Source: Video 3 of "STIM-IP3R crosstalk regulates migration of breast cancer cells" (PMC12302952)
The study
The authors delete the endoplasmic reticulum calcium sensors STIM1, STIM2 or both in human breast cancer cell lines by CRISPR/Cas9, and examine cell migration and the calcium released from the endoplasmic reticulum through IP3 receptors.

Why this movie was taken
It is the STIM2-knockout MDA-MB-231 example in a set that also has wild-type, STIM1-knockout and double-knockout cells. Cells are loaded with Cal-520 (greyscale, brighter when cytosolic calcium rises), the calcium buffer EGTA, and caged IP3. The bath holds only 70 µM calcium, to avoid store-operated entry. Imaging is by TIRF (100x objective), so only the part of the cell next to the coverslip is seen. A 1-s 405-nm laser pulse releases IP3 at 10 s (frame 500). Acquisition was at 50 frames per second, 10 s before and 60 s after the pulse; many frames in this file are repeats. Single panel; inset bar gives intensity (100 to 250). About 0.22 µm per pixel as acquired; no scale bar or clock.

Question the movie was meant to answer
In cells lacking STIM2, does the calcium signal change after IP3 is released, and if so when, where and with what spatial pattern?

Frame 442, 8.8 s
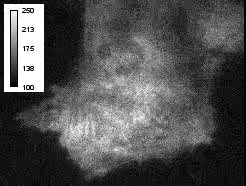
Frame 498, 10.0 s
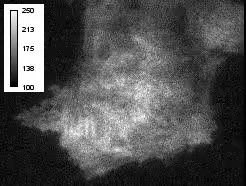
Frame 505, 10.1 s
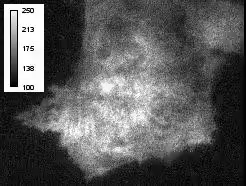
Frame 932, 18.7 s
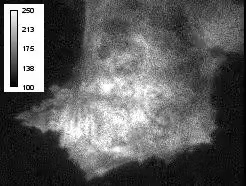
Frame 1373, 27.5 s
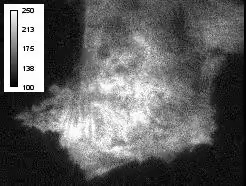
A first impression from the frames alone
A release site active before uncaging that later stays open for seconds at nearly constant height. Seen: the spot brightens slowly from about 5 s, switches on and off from 7.2 s, then opens for about 1 s at 15 to 16 s. It stays on without a visible break from about 18.2 to 23.4 s, shuts abruptly, and reopens to a similar height at 25.9 and 27.2 s. Known: IP3-evoked puffs in other cells usually last about a tenth of a second or less. Inference: this is either an IP3-receptor cluster in a persistent gating mode, or a plasma-membrane channel. Candidates for the latter are Orai1 held by the remaining STIM1, Piezo1 or a TRP channel; 70 µM bath calcium still leaves a large inward gradient. Similar height with sharp on and off steps suggests a small, fixed number of channels. If it is entry, it should not be counted as a puff in the genotype comparison.

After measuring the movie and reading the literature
A calcium spot switches on for seconds
In one breast cancer cell lacking STIM2, a fixed spot near the membrane flips between low and high calcium, starting before IP3 is released and once staying high for about five seconds; one wild-type cell had a similar spot later on, so losing STIM2 is not required, and what opens is unknown.

First, what could not be tested. The identity of the source needs the raw 50-Hz trace, a calcium-free bath, blockers and cells without IP3 receptors. None was available, so the cause is open.

Cells release calcium from the endoplasmic reticulum through clusters of IP3 receptors, usually as puffs lasting tens of milliseconds. The first reader noticed one spot in a STIM2-knockout cell that was active before IP3 was uncaged and later stayed bright for seconds. The pixels confirm it for that one spot.

It does not move. After two brief events it begins switching at 7.2 s, before the 10-s pulse. Its longest opening runs from 18.24 to 23.40 s, 44 consecutive samples, and ends within one 0.12-s sample. The centre is clipped by the display, so its flat top proves nothing. The surrounding halo, hardly clipped, reads about 34 when open and 4 when shut, and is similar before uncaging. Two levels describe the trace far better than one. The long opening is also improbable under one constant closing rate (P=0.0013), though that test was chosen afterwards.

Some measurements go the other way. The open level slopes slightly down and is noisier than the shut level; early data fit three or four levels slightly better than two. From 43 s most openings are brief and smaller. The reported slow brightening from 5 s may be compression.

One of five other movies, a wild-type cell, has a matching spot: four openings between 40 and 45 s to the same height, up to 2.4 s long. Losing STIM2 is therefore not required. That spot was silent before uncaging and later gave graded events, so early onset rests on one cell. A double-knockout cell has a one-second elevation with unequal peaks, which I read as a puff train. Two movies are too clipped to judge.

Store release fits the large signal in 70 µM calcium and the later graded events. A membrane channel fits the nearly fixed height and the early onset; TRPV1 sparklets look alike. Orai1 is unlikely, because its conductance is tiny. I hold the first two almost equally likely, and fast trains of puffs remain possible.

The paper pools puff measures, with mean rises and falls of about 0.1 s or less; Figs 5, 6 and S4 show no sustained site. 'Square' puffs are known, but I found none reported to last seconds. What is left as new is small: two sites in two cells, source unknown, that could distort puff counts.

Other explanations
Unresolved trains of ordinary puffs: 44 consecutive high samples, lag-1 correlation 0.14 and a one-sample closure speak against trains of variable height, but every sixth frame was read, so fast trains are not excluded; the raised spread in the open state and the graded later events are for it; 15%. Clipping making the flat top: true at the centre, not in the annulus or most of the wild-type site; 3%. Bright organelle or focus shift: drift 0-0.05 px, centroid within 1-2 px, halo rises too; 3%. Compression or repeated frames: steps occur at scattered times and no decoded sample repeats; 2%. Orai1 held by STIM1: conductance below 40 fS (abstract) makes one visible step in 70 µM calcium unlikely, and many Orai1 would not be expected to close together (inference); 3%. Dye saturation: modest rise for Cal-520 (established knowledge); 2%. Triggered by the 405-nm pulse: contradicted in this cell by onset at 7.2 s, not in the wild-type cell. The percentages are separate judgements, not a partition.

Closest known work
Nearest: PMC4337616 (passages opened), TRPV1 sparklets by TIRF, two levels, mobile or immobile, one moving example recorded for 5.6 s; same optical signature, but capsaicin-evoked, known channel, higher external calcium. PMC9971896 (passages opened): about 18% of IP3R3 puffs were 'square', with a sustained plateau, left out of kinetics; same shape, no seconds-long durations in passages read. PMC6127726 (passages opened): puffs about 30 ms, 63 ms for IP3R2 with an extended tail; far shorter. PMC6685976 (passages opened): Piezo1 flickers, possibly clusters or bursts; no matching dwell in passages read. PMC7253181 (passages opened): puffs and diffuse release in zero-calcium bath; no such site in passages read. PMC3974850 (abstract only): L-type sparklets. PMC13192893 (abstract only): optical Orai1 recording. Left as new: seconds-long two-level openings at native sites in these cells, 1 site in each of 2 cells, source unknown.

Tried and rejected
Centre height as evidence of unitary steps (clipped). A fixed-baseline search flagged slow rises in v2 and v7 as long openings; a sliding baseline cut the main site's own long opening to 2.76 s, so the search served only to find candidates and cannot prove absence. Candidates of 6 units or less with block-like traces (v1 y106 x224; v7 y116 x206; v8) were judged compression. Clear multiple levels: not shown; two and three components tie over 7.1-35 s (1730 v 1731), though early data slightly favour three or four. 50-Hz dwell analysis was not possible. Ten searches found no paper on seconds-long two-level IP3-evoked sites; the search covers only titles and abstracts of open papers.

